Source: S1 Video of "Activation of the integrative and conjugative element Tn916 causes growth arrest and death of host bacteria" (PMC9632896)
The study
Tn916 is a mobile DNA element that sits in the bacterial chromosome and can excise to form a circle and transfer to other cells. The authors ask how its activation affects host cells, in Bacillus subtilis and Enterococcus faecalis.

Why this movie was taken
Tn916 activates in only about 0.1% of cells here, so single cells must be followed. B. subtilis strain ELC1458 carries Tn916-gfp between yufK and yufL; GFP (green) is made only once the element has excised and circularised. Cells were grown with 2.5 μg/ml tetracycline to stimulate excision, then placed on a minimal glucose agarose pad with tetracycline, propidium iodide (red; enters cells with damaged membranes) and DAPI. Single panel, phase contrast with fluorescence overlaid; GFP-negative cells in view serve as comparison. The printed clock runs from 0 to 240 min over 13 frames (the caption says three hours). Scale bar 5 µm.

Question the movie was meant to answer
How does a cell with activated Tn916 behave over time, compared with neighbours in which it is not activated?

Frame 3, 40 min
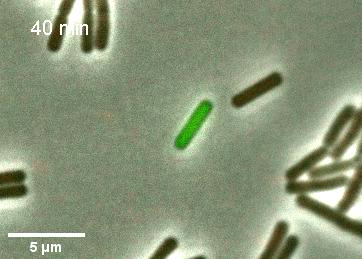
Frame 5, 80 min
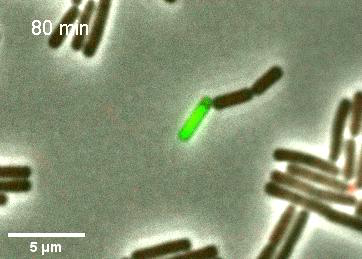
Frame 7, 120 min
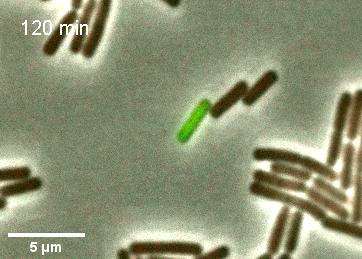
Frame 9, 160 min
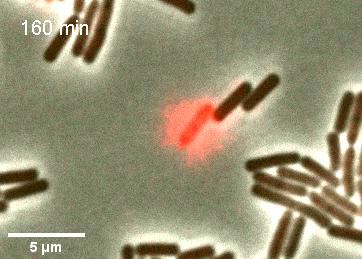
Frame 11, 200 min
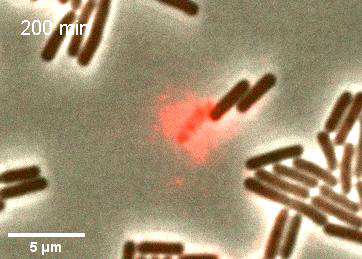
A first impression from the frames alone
Long arrested but unlysed state between growth stop and abrupt lysis. Seen: the activated cell stops elongating and shortens slightly by 60 min, stays a phase-dark GFP-filled rod to 140 min, and has lost GFP and stained strongly with propidium iodide by 160 min. Its neighbour elongates and divides meanwhile. Inference: growth arrest and envelope rupture may be two separable steps, perhaps caused by different element products or by one product reaching two thresholds. A growing rod that simply burst would not be expected to sit intact for about 80-120 min first. Only one activated cell is followed, so chance damage or light damage to a GFP-filled cell remains possible.

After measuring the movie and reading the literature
Tn916-active cell shrinks, waits, then bursts
In one filmed bacterium whose mobile element Tn916 had switched on, growth matched its neighbour's until 40 minutes, the cell was a tenth shorter by 60 minutes, and it burst only 80-120 minutes later.

The first reader's description holds for the one activated cell in this movie, but the cause is untested: there is no turgor or membrane-potential signal, no raw channel, no constitutive-GFP light control and no mutant movie.

That cell was not arrested when filming began. From 20 to 40 min it lengthened about as fast as its GFP-negative neighbour (54.2 to 55.8 px, against 54.2 to 55.5). By 60 min it was down to 49.9 px, with 15% less area and a narrower outline, while the neighbour reached 63.1 px with no loss of width. A second measurement agrees. It stayed small to 140 min and had ruptured by 160 min, losing GFP and gaining a red halo: a wait of 80-120 min.

Whether it was intact while it waited is doubtful. Its red excess over the neighbour was zero at 20 and 40 min and +40 at 140 min, at equal GFP brightness. I infer slow dye entry, but this is clear in one cell only. Red rises in the second movie are small and close to compression noise.

Four activated cells were followed in that second B. subtilis movie. Two show a long delay: one turns red at 140 min, the other shortens from 57 to 44 px and is still green at 160 min. One died by 40 min, and one could not be measured. The first of these speaks against a simple version of my reading, because it stopped lengthening at least 40 min before it shortened. A looser mask also failed to show the second cell's shortening. So contraction before rupture is plausible, but it need not be the moment of arrest. In E. faecalis, the resolved green cells of two colonies change colour in one step, which fits an acquisition change or a common trigger such as light; I drew no timing from it.

The source paper already contains most of the idea. Fig 6B shows a cell green and undivided at 2 h and red at 3 h. In the ICE-H1 hybrid, losing orf17-16 or yqaR largely restores growth but leaves much killing. Native Tn916 single-cell data did not resolve such a difference. The contraction and its timing were not in the passages or figures I saw. Small, non-growing cells that later lyse are known in B. subtilis ytr mutants.

What remains new is small: a contraction one to two hours before rupture, clear in one cell and partly supported in two. Frequent low-light imaging of many cells with a membrane-potential dye and constitutive-GFP controls would settle it.

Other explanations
1. Growth arrest with an intact envelope until a second trigger (first reader's version). For: GFP is retained and the rod stays dark to 140 min; C stops growing before it shortens and has little early red. Against: S1 shortens 11% and its red rises before rupture. About 40%.
2. Light damage of GFP-filled cells. For: no constitutive-GFP control in what I read; in S3 the resolved green cells of two colonies turn orange in one 10 min step while GFP- cells do not. Against: S2 cells become PI+ at different times (40, 100, 140 min, one not by 160); ICE-H1 batch cultures lose OD and CFU. About 10% as main cause; not excluded as a contributor.
3. Focus, display or codec artefact. Against: neighbour width is stable and two size methods agree in S1. For: S2 lengths come from GFP half-maximum, which is affected by clipping and contact. Below 5% for S1 contraction, about 30% for S2 shortening, about 25% for S1 early red.
4. GFP bleed-through is excluded by matched GFP; GFP photoconversion or autofluorescence is not, about 10%.
5. Tetracycline alone. Against: GFP- cells grow on the same pad and 20 of 20 activated cells lysed without tetracycline. Below 5%.

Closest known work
Nearest: PMC9632896 (source; opened). Same: activated cells stop dividing, die later, arrest and killing genetically separable in ICE-H1. Left as new: the contraction and the 80-120 min interval, from one cell with partial support in two more.
PMC13729185 (excerpts opened): B. subtilis ytr mutants form non-growing cells of reduced length and width that eventually lyse. Same outward sequence; no mobile element.
PMC5589764 (excerpts opened): B. subtilis prophage endolysin; cells lose membrane integrity while structurally intact, many lyse later. Different cause.
PMC4885824 (excerpts opened): R391 conjugation protein raises permeability and lyses the host. Gram-negative hosts; no single-cell timing in the passages read.
PMC6812849 (excerpts opened): ICEclc ParA/Shi delay division, then stop elongation. No shrink-then-rupture sequence in the passages read.
PMC8372035 (opening lines in search only, not opened): beta-lactam lysis mechanics.

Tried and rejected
Measurements against or weakening the reading:
- C did not lengthen from 20 to 60 min, before shortening at 80 min; its GFP was clipped at 40-60 min; after PI staining it measured 57.5 and 56 px in red, not shortened, though saturated red may spread.
- B measured 44.5 then 41 px before dying by 40 min: similar percentage to C, but two frames only, so not counted.
- A2's loose green mask gives 57-61 px from 100 to 160 min, not 44-48; that mask includes halo and has no separable earlier value.
- Early red in S2, cell minus local reference: A1 +4 and B +6 in the last frame before PI, C +1 to +4 at 80-120 min, A2 +8 beside a red dead cell. All near codec block noise.
- GFP falls from 80 min in S1, so GFP is not fully held; bleaching not excluded.
- S3: synchronous colour change, timing rejected. One E. faecalis pair was already yellow with GFP before it; cause unknown.
Failed methods: fixed blue threshold once cells touch; green-blob tracking in S2. Neighbour daughters could not be separated, so the S1 growth control covers 20-60 min only.
Searches found no Tn916 contraction report, but cover open titles and abstracts only.

